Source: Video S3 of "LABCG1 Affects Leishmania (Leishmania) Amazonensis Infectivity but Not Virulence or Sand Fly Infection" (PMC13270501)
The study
The authors use CRISPR-Cas9 to delete the ABC transporter gene LABCG1 in the PH8 strain of Leishmania (Leishmania) amazonensis, then compare wild-type (WT), Cas9-expressing parental (Cas9), knockout (KO) and add-back (AB) parasites in culture, macrophages, mice and sand flies.

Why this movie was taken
It is part of the sand fly infection experiment. Lutzomyia longipalpis females were fed through a chick membrane on rabbit blood containing promastigotes of one line (5 million per mL). Midguts were dissected in PBS 7 days later, and intact ones were filmed by phase contrast at 400x. The listing describes anterior midguts, one movie per line. The frames do not say which line this is; from the usual order it may be KO, but this is unsure. Single panel, no fluorescent marker. The scale bar reads only "200pixel"; no clock is printed and the frame interval is not given.

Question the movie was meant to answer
What do the parasites look like and do in the anterior midgut of a sand fly infected with this line?

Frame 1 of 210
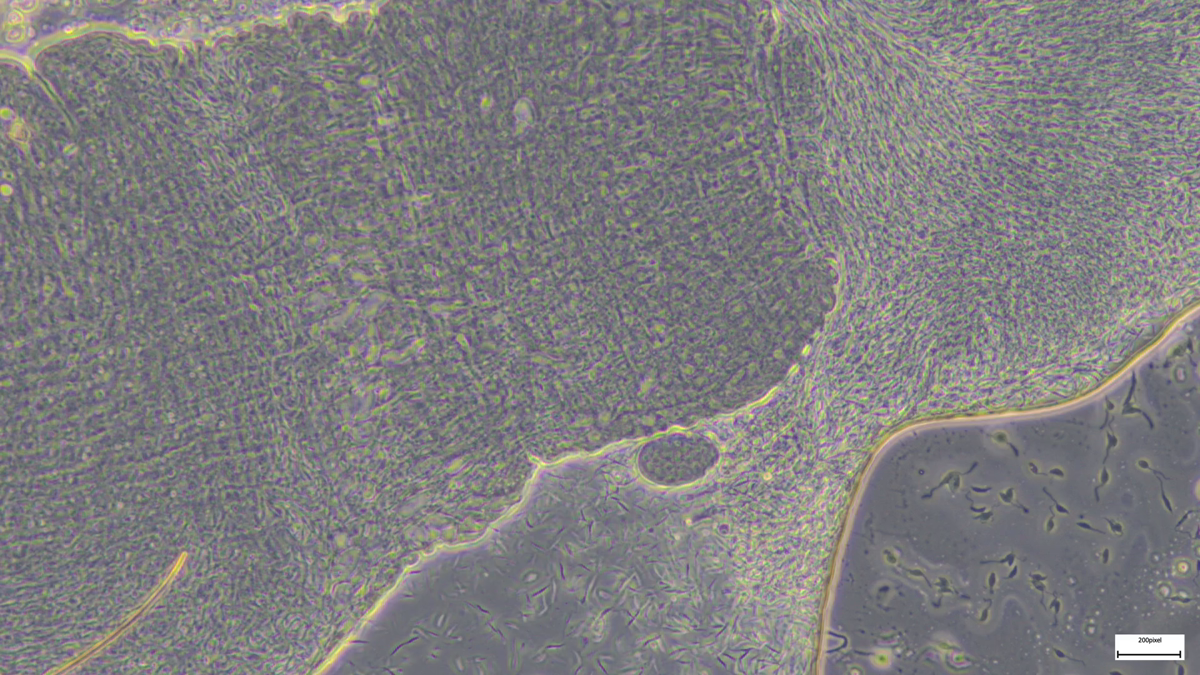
The midgut of a *Lutzomyia longipalpis* female is carrying a heavy *Leishmania* infection seven days after the blood meal, when in permissive flies blood digestion and escape from the peritrophic matrix are usually over. Promastigotes then normally hold to the epithelium partly through surface lipophosphoglycan, move forward, multiply, and partly mature into transmissible metacyclics near the stomodeal valve. LABCG1 is an ABC transporter; earlier work on *Leishmania* LABCG1/2 points to roles in phospholipid exposure, oxidative stress resistance and virulence. The experiment asks whether losing it impairs this colonisation. The line here is unconfirmed, though possibly KO.

The large flattened tissue is probably gut wall, since its crossed striations fit the circular and longitudinal muscle lattice around the epithelium. Beside it, slender cells, most likely promastigotes, are packed into a continuous, locally aligned sheet, as elongated cells become when crowded. They thin to scattered individuals below the tissue. Beyond the smooth boundary lie separate cells with broader bodies and tapering or flagellum-like ends, perhaps a different promastigote form, or the same cells less crowded.

The parasites have thus reached high density, but one frame cannot show swimming or attachment. Lumen and leaked contents cannot be securely distinguished, and shape alone does not establish metacyclics.

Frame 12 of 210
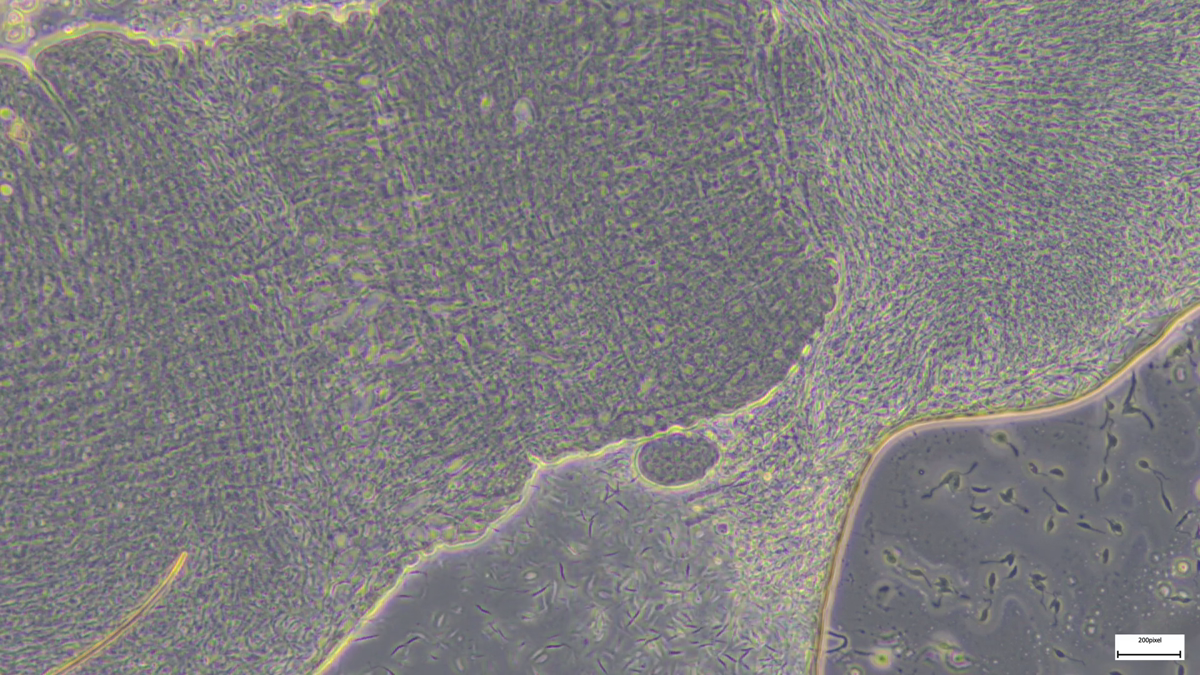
The parasites are alive, and they move at different tempos in different places. Inside the gut, a stream of slender cells advances along a narrow oblique channel, all one way, toward the gut margin that borders the sparse pool, covering about a third of a body length over the interval. Stationary striations show through it, so it lies at another depth, probably in the lumen. Neighbours travel together, fastest in mid-channel, so fluid is probably carrying them. The wall shows no contraction; pressure on a flattened, perhaps leaking gut is my guess at the cause.

In the pool, many slender cells, often slightly out of focus, change place and angle within two or three frames without a shared direction, best explained by flagellar swimming. *Leishmania* usually swims with a tip-to-base beat (PMC6615630); the waves are not resolved here. Several sharp, dark cells among them stay put, probably stuck to the glass.

The deep sheet hardly changes, whereas its thin edge next to the pool is restless, as if crowding hinders the packed cells. Cells beyond the smooth boundary keep their positions and postures, probably stuck, stranded or dead.

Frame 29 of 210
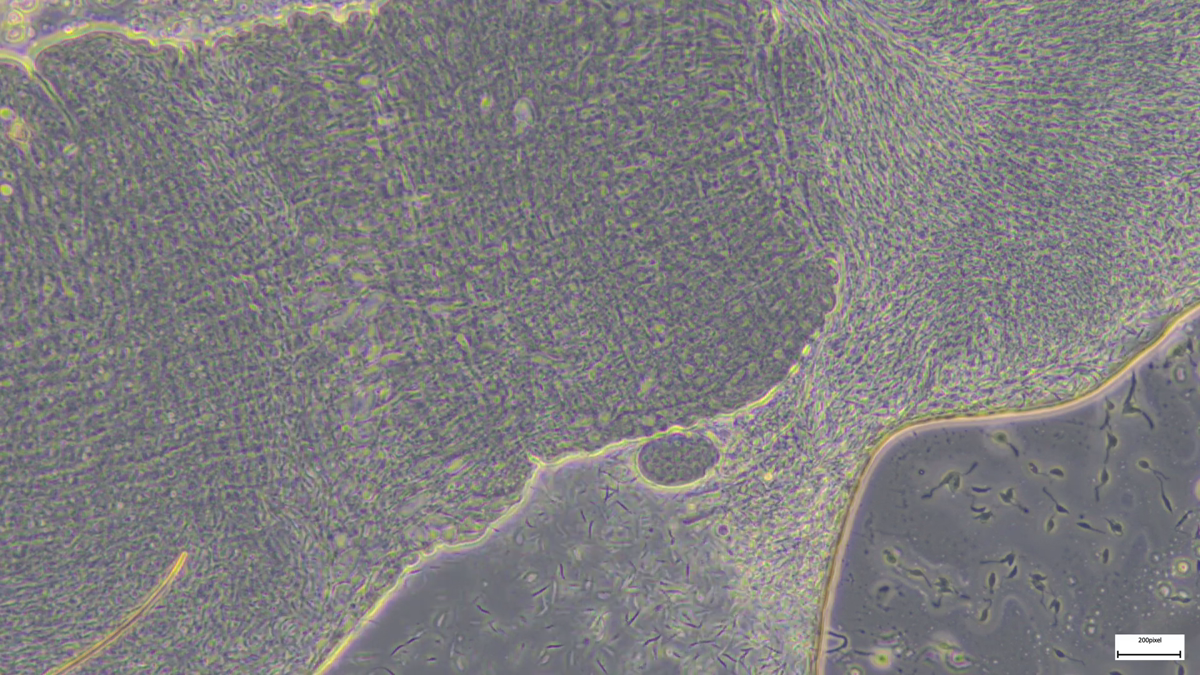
The parasites keep up three kinds of behaviour: cells carried in a stream inside the gut, free swimmers in the pool, and cells held in place. The stream continues the same way along its channel, by about half a body length where it is clear, and weaker side currents run into it from within the tissue. The gut lattice around it stays uncontracted, so peristalsis is not the driver.

In the pool, swimmers reshuffle within a few frames, while sharp dark cells, including a close pair in a shallow V and an oblique cell near the oval body, keep place and tilt. They could be stuck to the glass, beating in place, or dead. Two parallel dark rods just below the oval also hold still; the clearer is about twice as long and two to three times as thick as a promastigote, so it is more likely a strand of tissue or a bundle of cells than one parasite.

The deep sheet keeps its alignment almost cell for cell, and its diffuse edge with the pool does not advance. Cells beyond the smooth boundary remain fixed. Nothing here distinguishes a LABCG1 effect from normal colonisation.

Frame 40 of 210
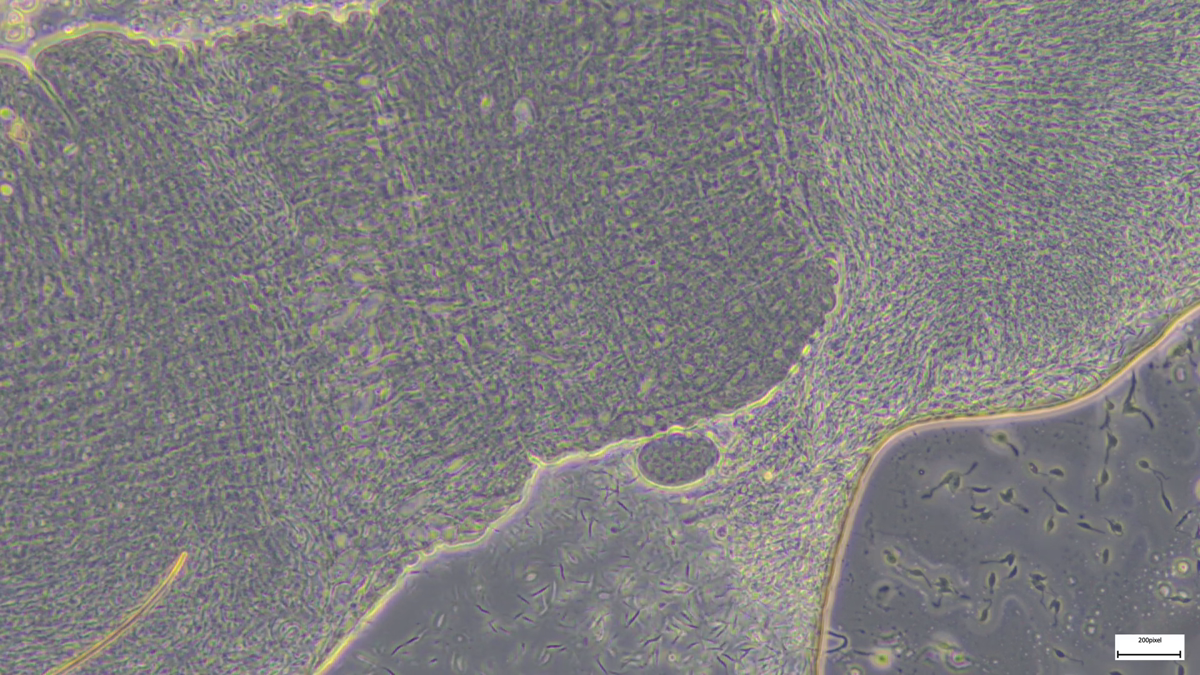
The promastigotes stay active, with swimmers exchanging in the pool while the stream inside the gut carries other parasites onward by about a third of a body length in mid-channel. The strip between the gut wall and the oval body is occupied, with its held dark cells in place and paler, out-of-focus swimmers passing around them. Occupancy there rises and falls from frame to frame without a trend.

The small round bodies near the oval do not all behave alike. A bright one shifts by roughly half a body length toward the pool, whereas one lodged in the sheet and a dark-ringed one beside the rods stay nearly where they were. Weak local currents or pushes from beating cells could move the loose one; the others are probably trapped or stuck.

The smooth, fixed boundary may be a liquid–air edge in the preparation, which would explain the unmoving cells beyond it as stranded in a thin film; this is a guess. The gut wall remains uncontracted, and the free parasites show no shared heading.

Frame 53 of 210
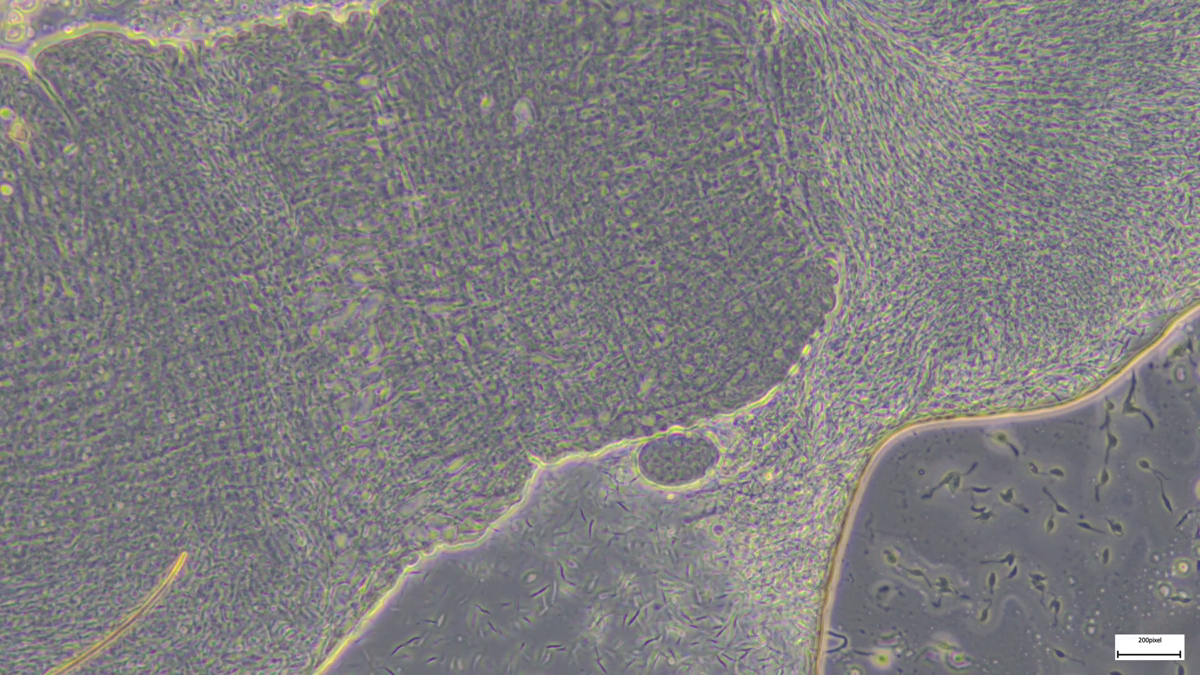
Individual swimmers keep reshuffling in the pool while its overall abundance stays level. Cells there appear both sharp and dark and pale and blurred, so the pool has depth. The sharp ones are mostly the same held individuals as before, in one plane, probably at the glass; the pale ones are exchanged within a few frames. Some apparent arrivals and losses are therefore probably parasites tilting or swimming through the focal plane.

Inside the gut, the stream of slender parasites runs on in the same direction, again by about a third of a body length. A bright round body below the oval also moves by about half a body length toward the pool, along the oval's edge, so fluid or beating cells displace loose objects there, though not the held cells.

The deep sheet keeps its alignment and the gut wall does not contract. Cells beyond the smooth boundary remain fixed. Motility persists in at least part of this population, but without a confirmed line or a frame interval, it cannot be turned into a swimming speed or a LABCG1 effect.

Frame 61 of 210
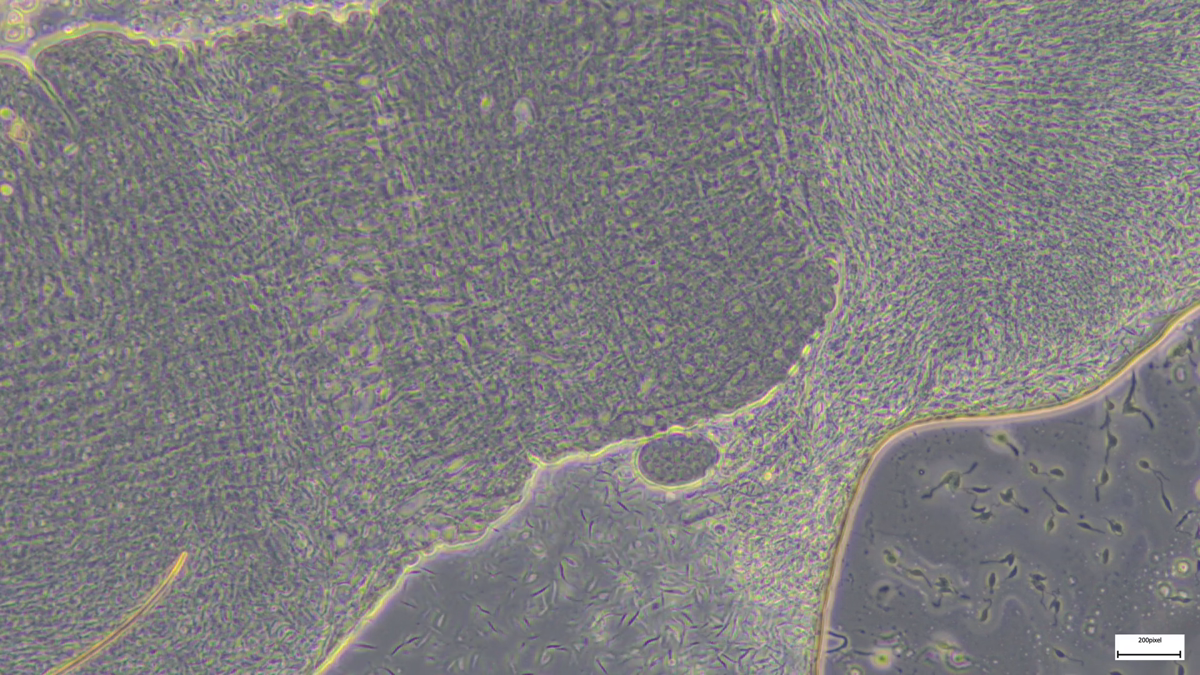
The promastigotes go on exploring the pool as individuals, without a front or a shared heading. In the strip between the gut wall and the oval body, more sharp, dark cells show at the end of this short interval than at its start, but no more than at other times before, so this is turnover of swimmers through the focal plane rather than an advance on the tissue. The V-shaped pair and the oblique cell near the oval keep their places through it, which makes the strip look more stably populated than its free swimmers are.

Inside the gut, the stream still carries parasites along its channel in the same direction, by about a quarter of a body length, and the wall around it does not contract. Transport within the gut and wandering outside it therefore continue side by side, with different causes.

The two dark rods below the oval hold their arrangement, and the packed sheet retains its alignment.

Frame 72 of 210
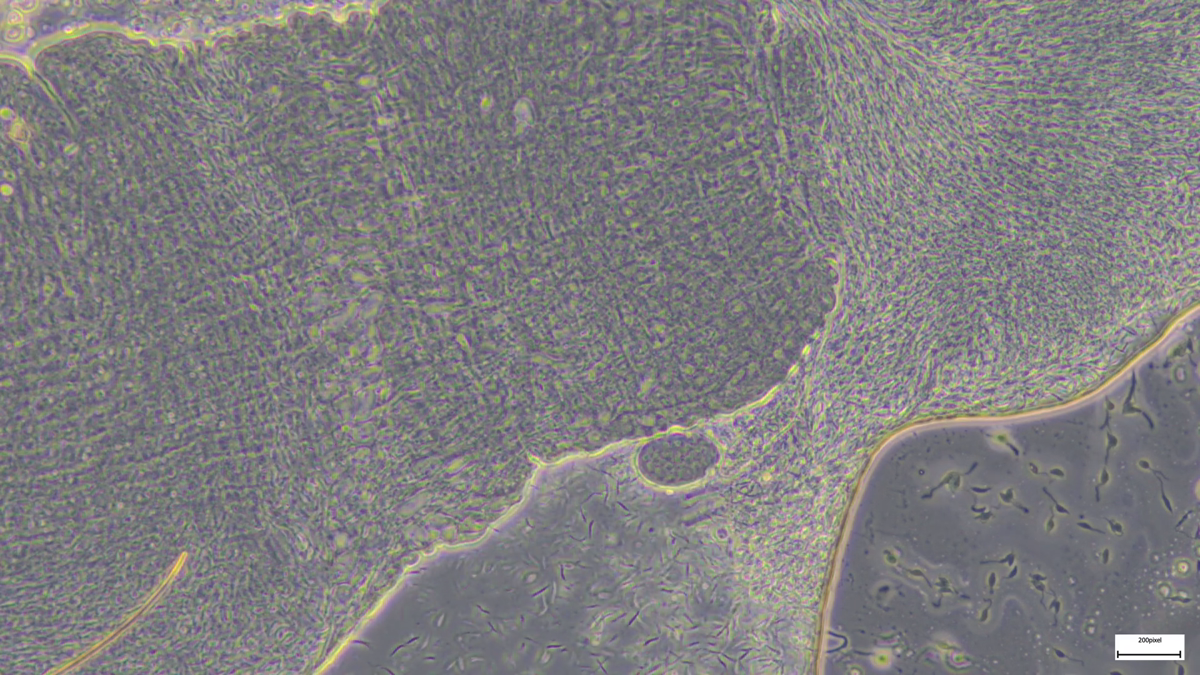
The promastigotes go on moving individually, and the infection as a whole stays steady. In the strip between the gut wall and the oval body, pale swimmers keep changing position and angle and do not build up. A few dark cells, including a bowed one and a straight one beside the oval, keep their places, so they are probably stuck to the glass or held at one end. This does not show the flagellar attachment known from sand fly guts.

Just below the oval body, the two dark rods keep their parallel arrangement while free neighbours cross and pass them. Their size argues against single parasites; a tissue strand or a bundle is more likely. The bright round body near them shifts only slightly, still at the oval's edge.

The stream inside the gut continues along its channel, and the deep sheet keeps its alignment, with no contraction of the gut wall. Persistent motility shows that some parasites are alive, but gives no measure of LABCG1's contribution.

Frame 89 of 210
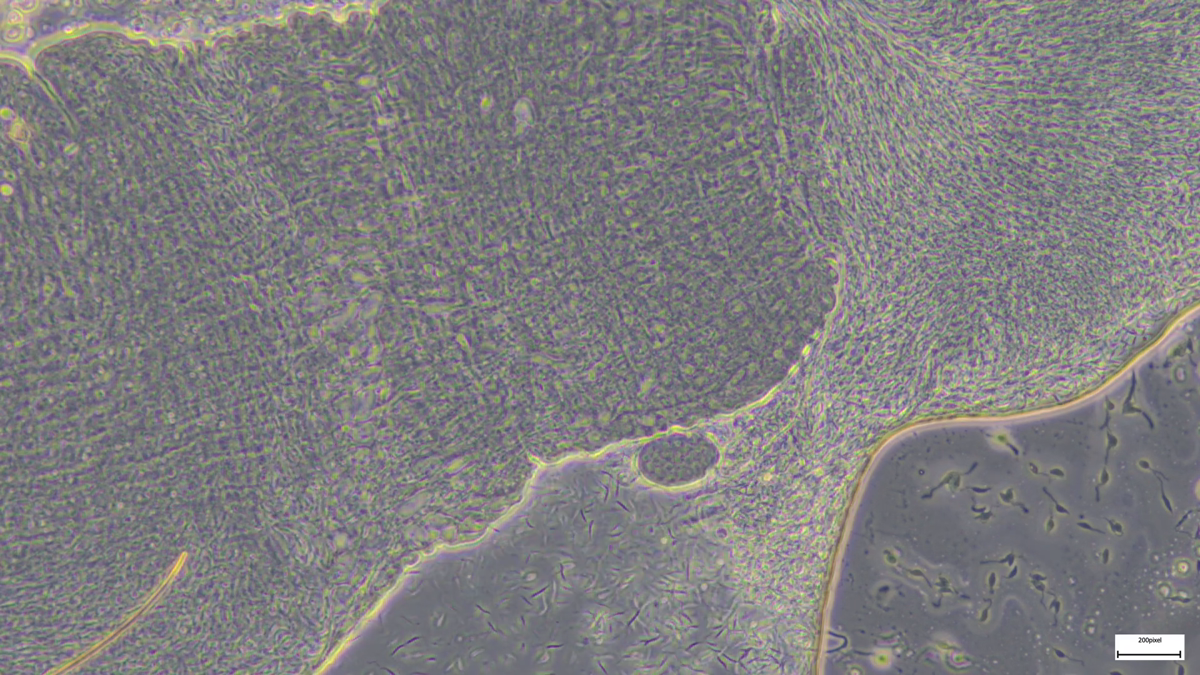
The promastigotes keep swimming individually, and the infection shows no new phase. In the sparse pool, free slender cells are repeatedly replaced at new angles, including in the strip beside the gut wall, which does not fill further. The same dark cells stay among them: the V-shaped pair, the oblique cell and the two beside the oval. Exchange therefore concerns the swimmers only, with no sign of accumulation at the tissue.

The two dark rods below the oval hold their arrangement. At times a free cell crosses them and briefly changes their outline, so their contrast need not report movement of the rods themselves.

Late in the interval, a small round body in the pool below the oval becomes bright, without any matching shift in the gut edge. It has probably moved slightly in depth, perhaps nudged by beating parasites. Inside the gut, the stream carries parasites on by about half a body length in mid-channel. The deep sheet stays aligned, the gut wall does not contract, and nothing here isolates a LABCG1 effect.

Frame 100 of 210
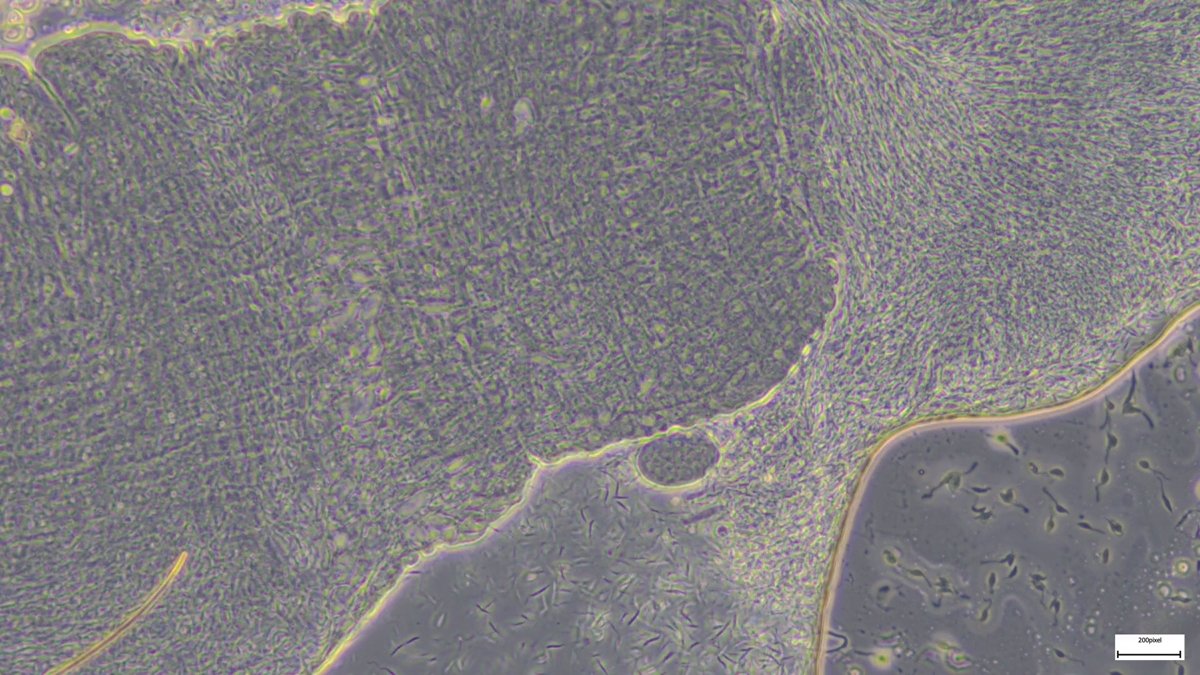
The infection shows no new phase: free promastigotes keep exchanging at changing angles, with no shared heading and no build-up along the gut wall. A long cell lying off the lower gut edge, the V-shaped pair and the cells beside the oval have the same place at both ends of the interval, so held or inactive parasites are scattered through the pool, probably on the glass.

The two dark rods below the oval keep their arrangement and almost the same contrast, and the round body beside them is still the dark ring it has been. The neighbouring parasites move, but nothing suggests that this patch as a whole has shifted in depth. The rods behave as a fixed structure, such as a tissue strand or a bundle, with swimmers passing over it.

The stream inside the gut goes on in one direction along its channel, while the striated wall stays relaxed. The deep sheet keeps its alignment.

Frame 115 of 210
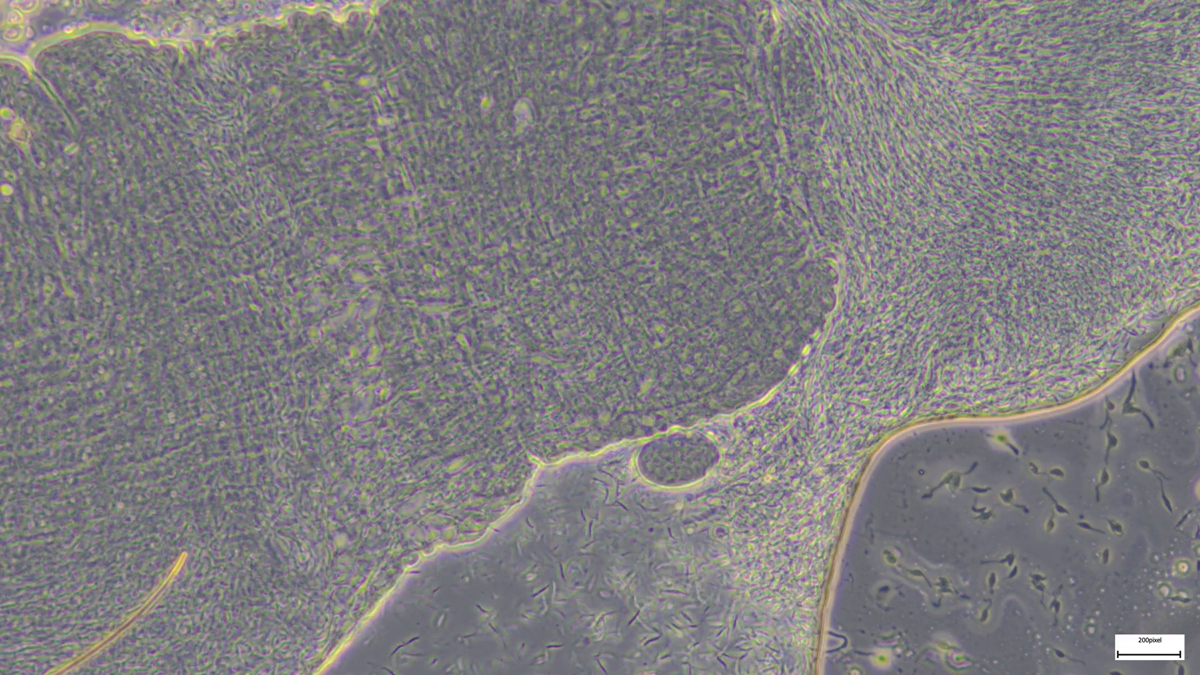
The promastigotes keep swimming without building up anywhere in the pool. Free slender cells change place and angle between moments, and the strip beside the gut wall holds about as many as before. Several conspicuous cells near the oval are bowed rather than straight, but the most distinct of them has lain in the same place throughout the interval. A beating flagellum can flex the pliable, microtubule-lined promastigote body, so it may be a held cell bending on the spot, or one stuck in a curved posture; the frames do not resolve a beat.

The two dark rods below the oval keep their alignment but look fainter and more notched by the end, while the gut edge stays sharp. Free cells crossing or lying over them are the likeliest reason, since the rods do not move.

Inside the gut, the stream still carries parasites one way along its channel. The wall does not contract, so this transport is probably pressure-driven flow, whereas the reshuffling in the pool needs the parasites' own motility. The deep sheet stays aligned.

